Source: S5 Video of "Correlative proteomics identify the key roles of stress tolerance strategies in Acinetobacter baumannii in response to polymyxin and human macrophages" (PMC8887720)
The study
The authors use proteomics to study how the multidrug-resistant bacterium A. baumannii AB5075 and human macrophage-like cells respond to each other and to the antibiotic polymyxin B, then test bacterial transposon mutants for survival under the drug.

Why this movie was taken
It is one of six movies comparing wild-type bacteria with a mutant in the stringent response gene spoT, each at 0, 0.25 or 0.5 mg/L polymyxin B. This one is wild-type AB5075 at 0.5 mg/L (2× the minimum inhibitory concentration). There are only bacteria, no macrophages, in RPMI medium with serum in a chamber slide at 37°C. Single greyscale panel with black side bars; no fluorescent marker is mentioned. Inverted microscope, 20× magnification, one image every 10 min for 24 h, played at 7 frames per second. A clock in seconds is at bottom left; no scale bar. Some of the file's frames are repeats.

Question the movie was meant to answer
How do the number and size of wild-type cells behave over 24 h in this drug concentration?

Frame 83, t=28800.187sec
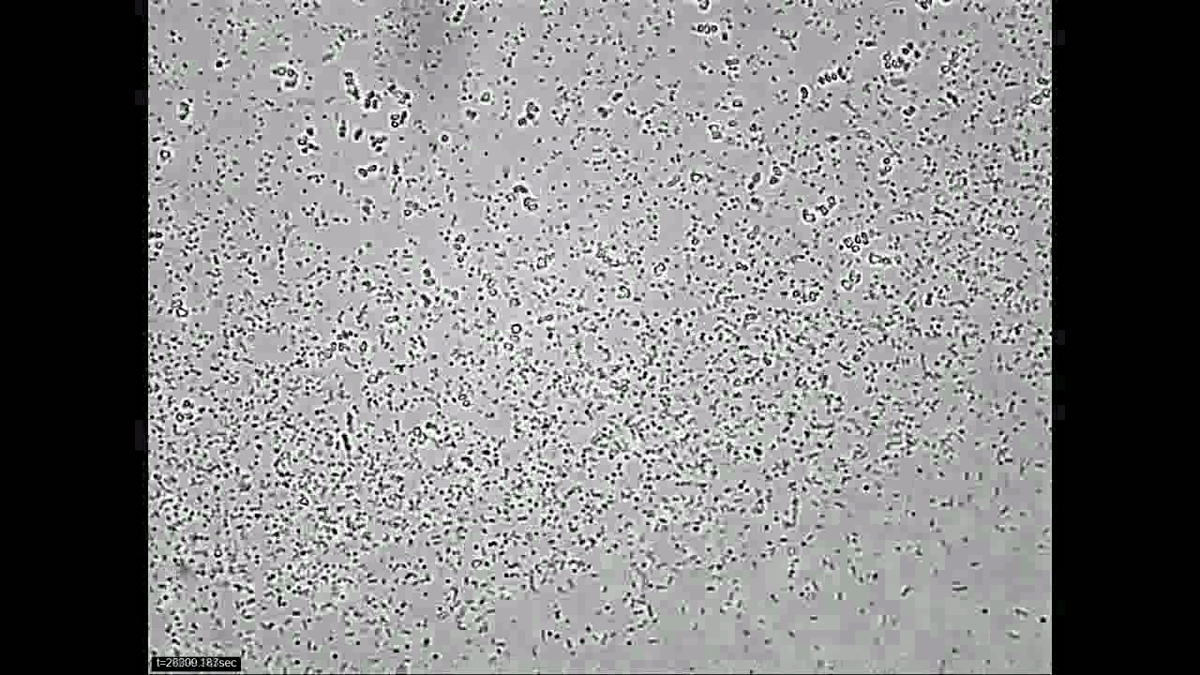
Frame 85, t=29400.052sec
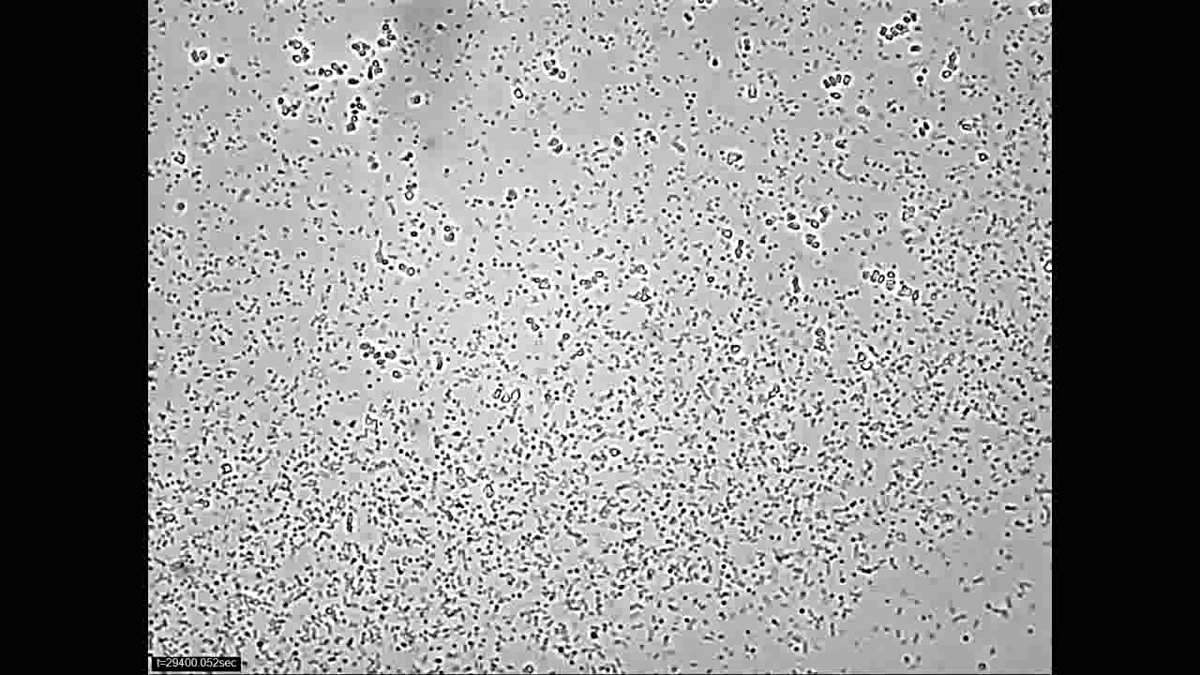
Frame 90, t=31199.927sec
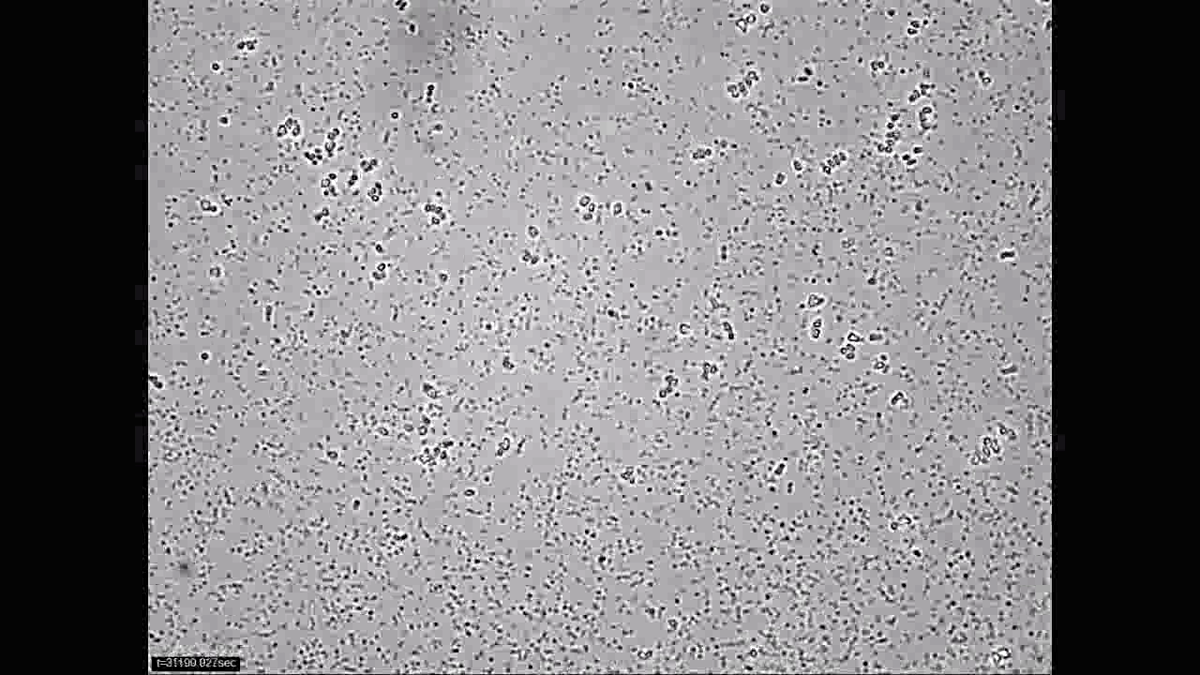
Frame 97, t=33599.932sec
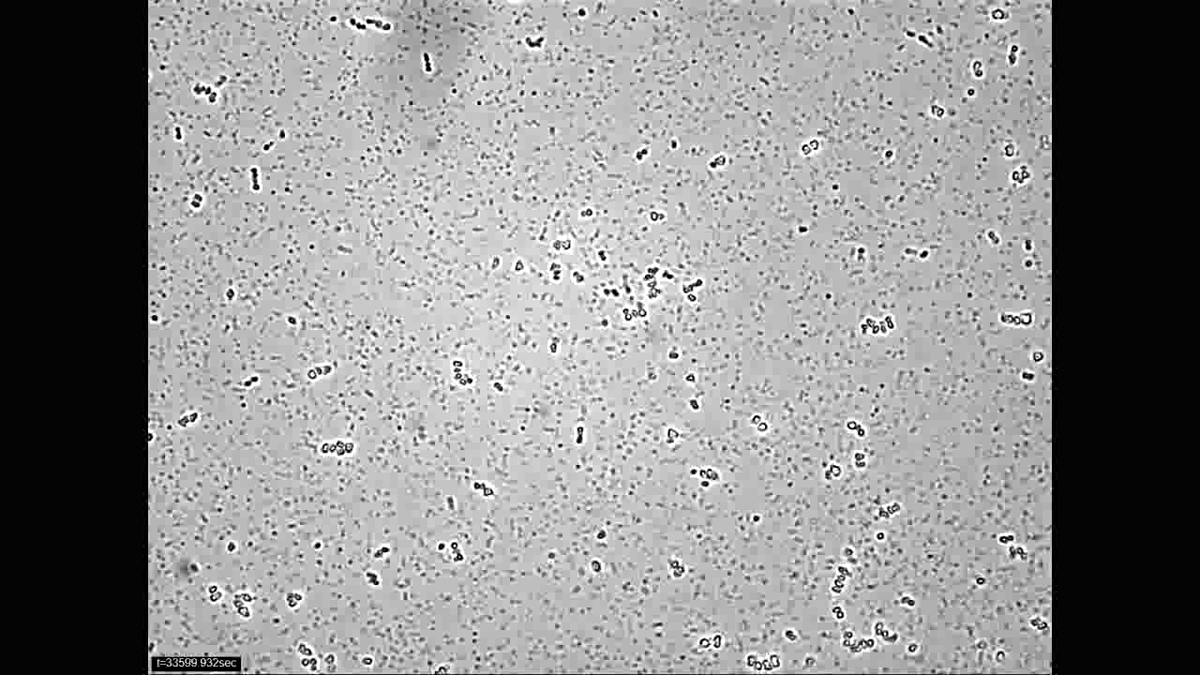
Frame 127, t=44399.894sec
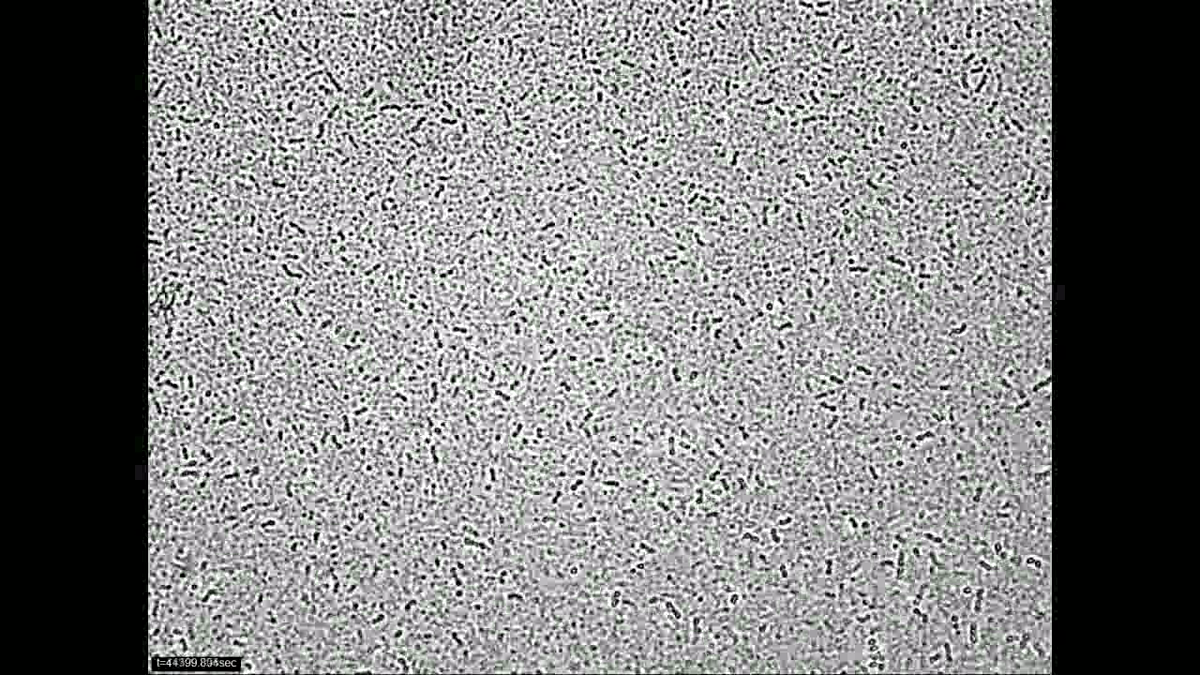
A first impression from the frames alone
Swollen chains may be the founders of the late regrowth, recovering rod shape instead of dying. Between frames 93 and 121 the large cells span a range: pale-centred chains, dark beaded chains, dark doublets, then compact rods. The mix shifts toward the dark and compact forms as regrowth starts at many separate places. At frame 121 some short chains still contain round or pale units beside dark rods. Inference: cells that looked damaged may have rebuilt their envelope, resumed separation and seeded the final layer. A distinct resistant rod lineage among them would give the same picture, because no individual is tracked.

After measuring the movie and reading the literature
No sign that pale swollen chains seed regrowth
Under polymyxin the view does change from a mix with pale swollen chains to mostly dark rods as regrowth starts, but the number of pale chains falls too little to account for the rods, and none of six stuck chains that could be followed grew.

The decisive test, following free cells into the final layer, cannot be run: they move too far in 10 min. What follows is about counts and six stuck chains in one movie.

Wild-type A. baumannii at twice the inhibitory level of polymyxin B grows in two waves, as the paper's Fig 5 plots. The reader saw pale swollen chains give way to dark doublets and rods before the second wave, and suggested that the swollen chains recovered and founded it.

The change is real. The pale share of large objects falls from about 21% at frame 97 to 2-3% at frames 119-121 at every threshold tried. It is not general refocusing: a stuck pale chain stays pale while dark rods appear beside it.

The founder claim is not supported. After frame 102 pale objects stay at 11-30 while dark ones rise from 137 to 587 at frame 121. If each pale object lost between frames 105 and 119 had become a dark founder, these would be 19 against 131 already dark. From frame 107 the dark count follows one exponential with a 39-min doubling, slower than untreated growth at about 30 min, so no extra source is required.

Six chains stayed stuck long enough to follow: 4 with pale units and 2 wholly dark. None grew 1.4-fold (0 of 6), most over only 30-80 min, one pale chain over about 190-200 min. The same tracking found growth in 3 of 6 stuck cells of the untreated movie and no false tracks when frames were shifted. Stuck chains may be a dead sample.

Some results go against my own reading. The 2 dark chains did not grow either. Dark counts were flat over frames 98-107, so the growing stock shows itself only from about 107. Chains that bud dark cells without changing their own number would escape the count, and dark units lie beside the stuck pale chain at frames 119 and 124. Large objects increased fivefold between frames 37 and 61 under drug, so large, chained cells as a class were not simply dying.

So what is seen is a shift in mix by multiplication of dark cells. That these descend from a never-swollen minority is inferred. I give a dark minority 55%, revived faint cells 15%, pale founders 13%, arrivals from outside 13%. Why they survive is untested.

The chained stage was not seen in the five other movies, but this condition has no second movie. Damaged-looking AB5075 cells that divide again and multi-septate AB5075 linked to colistin-resistant isolates are already in print, so only the description is new.

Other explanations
1. Pale chains recover rod shape, or bud rods, and found the layer. For: mixed pale and dark chains exist (frames 112 and 121); dark units are seen beside the top of the stuck pale chain at frames 119 and 124, which could be budding or passing cells; large objects rose from 63 at frame 37 to 332 at 61, in 140 min, under constant drug. Against: small net pale loss; 0 of 4 stuck chains with pale units grew, the longest for about 190-200 min. About 13%. 2. Revival of the faint small cells, about 2,500-2,800 at frames 90-119. For: very few would be needed. Against: nothing seen. About 15%. 3. Cells carried in from outside. For: most cells change place between frames, and a dense band crosses the view in this movie (frames 73-86) and in S3 (90-97). Against: the late rise is in all bands together. About 13% as the main cause. 4. Focus, compression or counting artefact: a stuck pale chain stays pale while dark rods appear beside it, which rules out a general focus change; brightness jumps every 12 frames disturb single counts, not the trend. About 4%.

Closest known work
Nearest opened: PMC13595966 (passages), same strain AB5075; time-lapse shows some propidium-iodide-positive cells divide again after a polymyxin probe. Same: cells that look damaged can regrow. Differs: 0.25x MIC, agarose pad, 1 h, dye uptake and not chains. PMC8545086 (opened): AB5075 has subpopulations with three or more septa and forms filaments; this goes with recovery of colistin-resistant LOS-deficient isolates. Differs: no movie of reversion. PMC11356899 (opened): filamented and shrunken A. baumannii after 30 min of colistin; no regrowth. PMC7827689 (opened): altered envelope in colistin-dependent cells. Search entries only: PMC7534296, PMC10269815, PMC10245395 (colistin heteroresistance); PMC12880740 (Klebsiella spheroplasts become rods after meropenem removal). Left as new: only the description, in one movie, of a chained, partly pale stage before the second wave.

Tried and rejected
A check returned nothing and was replaced by checks. Strip A of a check was misplaced and redone in a check. Most stationary objects in checks were dust. My earlier statement that dark cells were dividing by frame 102 is withdrawn: they were flat until about 107. Stuck-object tracking in a check was checked both ways: in untreated S1, 3 of 6 stuck cells grew at least 1.4-fold (a fixed mark near x=184, y=569, seen in both movies, left out), and shifting frames by 17 px gave 0 false tracks in each run. In frames 37-90 it gave no usable large chain (6 tracks: the fixed mark and objects that mostly shrank or stayed near single-cell size), so early growth by single chains is untested. Areas were not compared with the weaker-contrast S2, S4 and S6.

